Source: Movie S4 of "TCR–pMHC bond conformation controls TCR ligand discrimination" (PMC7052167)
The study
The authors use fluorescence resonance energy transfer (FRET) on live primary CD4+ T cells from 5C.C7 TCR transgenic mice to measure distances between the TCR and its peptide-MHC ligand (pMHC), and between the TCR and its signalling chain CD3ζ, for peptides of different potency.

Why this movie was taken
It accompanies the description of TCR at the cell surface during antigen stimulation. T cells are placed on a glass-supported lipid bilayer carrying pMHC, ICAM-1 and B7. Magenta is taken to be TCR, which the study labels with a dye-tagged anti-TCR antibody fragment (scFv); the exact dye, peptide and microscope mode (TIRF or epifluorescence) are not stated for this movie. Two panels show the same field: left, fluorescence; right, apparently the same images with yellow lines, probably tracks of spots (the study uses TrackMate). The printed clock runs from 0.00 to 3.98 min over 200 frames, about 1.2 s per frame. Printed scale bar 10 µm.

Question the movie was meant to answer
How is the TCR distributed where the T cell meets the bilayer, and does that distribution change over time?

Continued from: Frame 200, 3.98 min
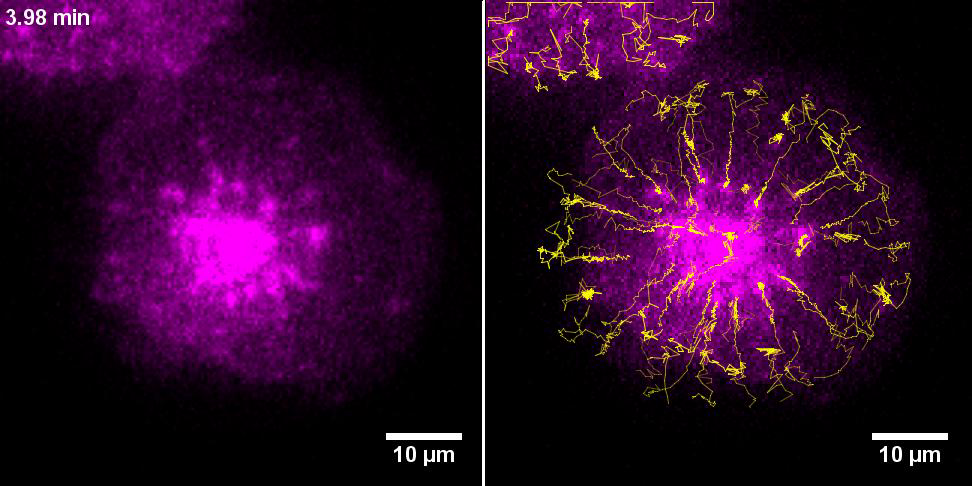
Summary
A T cell reads a surface by pressing its TCRs against pMHC, and its cytoskeleton then spreads the contact and sorts the receptors. From 0 to about 0.8 min this cell kept a small, shifting contact, with TCRs in an uneven ring and peripheral patches. It then spread rapidly, from roughly 18 to 40 µm across by 1.34 min by the printed bar, probably by actin polymerisation with LFA-1 adhesion. Small TCR foci formed along the advancing rim while the older patches stayed behind and joined into a branched central cluster.

Inward transport began while the cell was still spreading: one flank focus reversed at about 1.08 min and joined the cluster by about 1.6 min, and a second left the opposite flank at about 1.38 min while the edge beyond it advanced. Net spreading ended between 1.6 and 2.2 min, as rim foci came to travel inward from nearly all sides, probably pMHC-bound microclusters dragged by retrograde actin flow. They slowed near the middle and most formed a collar by 3.16 min, though at least one followed from the outer zone merged with the core by about 3 min. By 3.98 min the core had broadened by absorbing nearby foci, giving an early cSMAC, while protrusion and retraction continued locally at the edge. A second T cell spread alongside.

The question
TCR distribution is uneven and changes strongly. It goes from a patchy ring with a dim middle (0.00 and 0.76 min), to a central branched cluster with rim foci (1.34 min), to foci converging around a dense core (2.66 min), to a broad core with a collar and sparse periphery (3.98 min). The radial tracks at 2.66 and 3.98 min support inward movement.

The movie answers the question clearly for this cell's visible pattern, but only partly for its mechanism and generality. One cell was followed throughout, pMHC and actin are unlabelled, the peptide is unstated, and clipped brightness and early out-of-focus haze prevent measuring how much TCR accumulated. The study's CD3ζ-GFP movie shows another cell passing through a similar sequence, from scattered foci to a branched centre with rim foci to one compact core, within about 3.5 min.

The printed bar probably overstates distances about fourfold. Here the footprint peaks near 1,570 µm² and early microclusters move at about 0.45 µm/s, whereas mouse CD4+ T cells on similar bilayers reached about 100 µm² and 5.5 µm/min, or 0.09 µm/s (PMC3421155). The cell in the CD3ζ-GFP movie is only about 11 µm long by its own bar.

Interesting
First, most of the core assembles from patches present before spreading, before inward travel becomes general; only one focus had visibly joined it by 1.68 min. Early contact sites may therefore seed the cSMAC. This agrees with reports that microclusters form first at the centre of the contact and that those formed later move in after maximal spreading (PMC4923147), although here the first foci moved before spreading ended. I am fairly confident of the order, less of the cause, since folded membrane could contribute. Photoactivating TCRs in early patches or at the rim would show which supply the core.

Second, microclusters start fast and slow down, and many stall outside the core. In Jurkat cells they keep pace with distinct flows of outer branched actin and inner actomyosin arcs (PMC5560663), so the slowing could mark that handover, followed by weak flow or crowding. Against a large role for contraction, depleting myosin IIA in mouse T cells lowered microcluster speed only slightly (PMC3421155). I am confident of the slowing but not its cause. Imaging F-actin with TCR while inhibiting Arp2/3, myosin II or dynein would separate these.

Third, spreading starts abruptly near 0.8 min after a hesitant phase, perhaps when signalling crosses a threshold. This is a guess from one cell. Calcium imaging across peptides of different potency, null peptide, or ICAM-1 alone would test it.

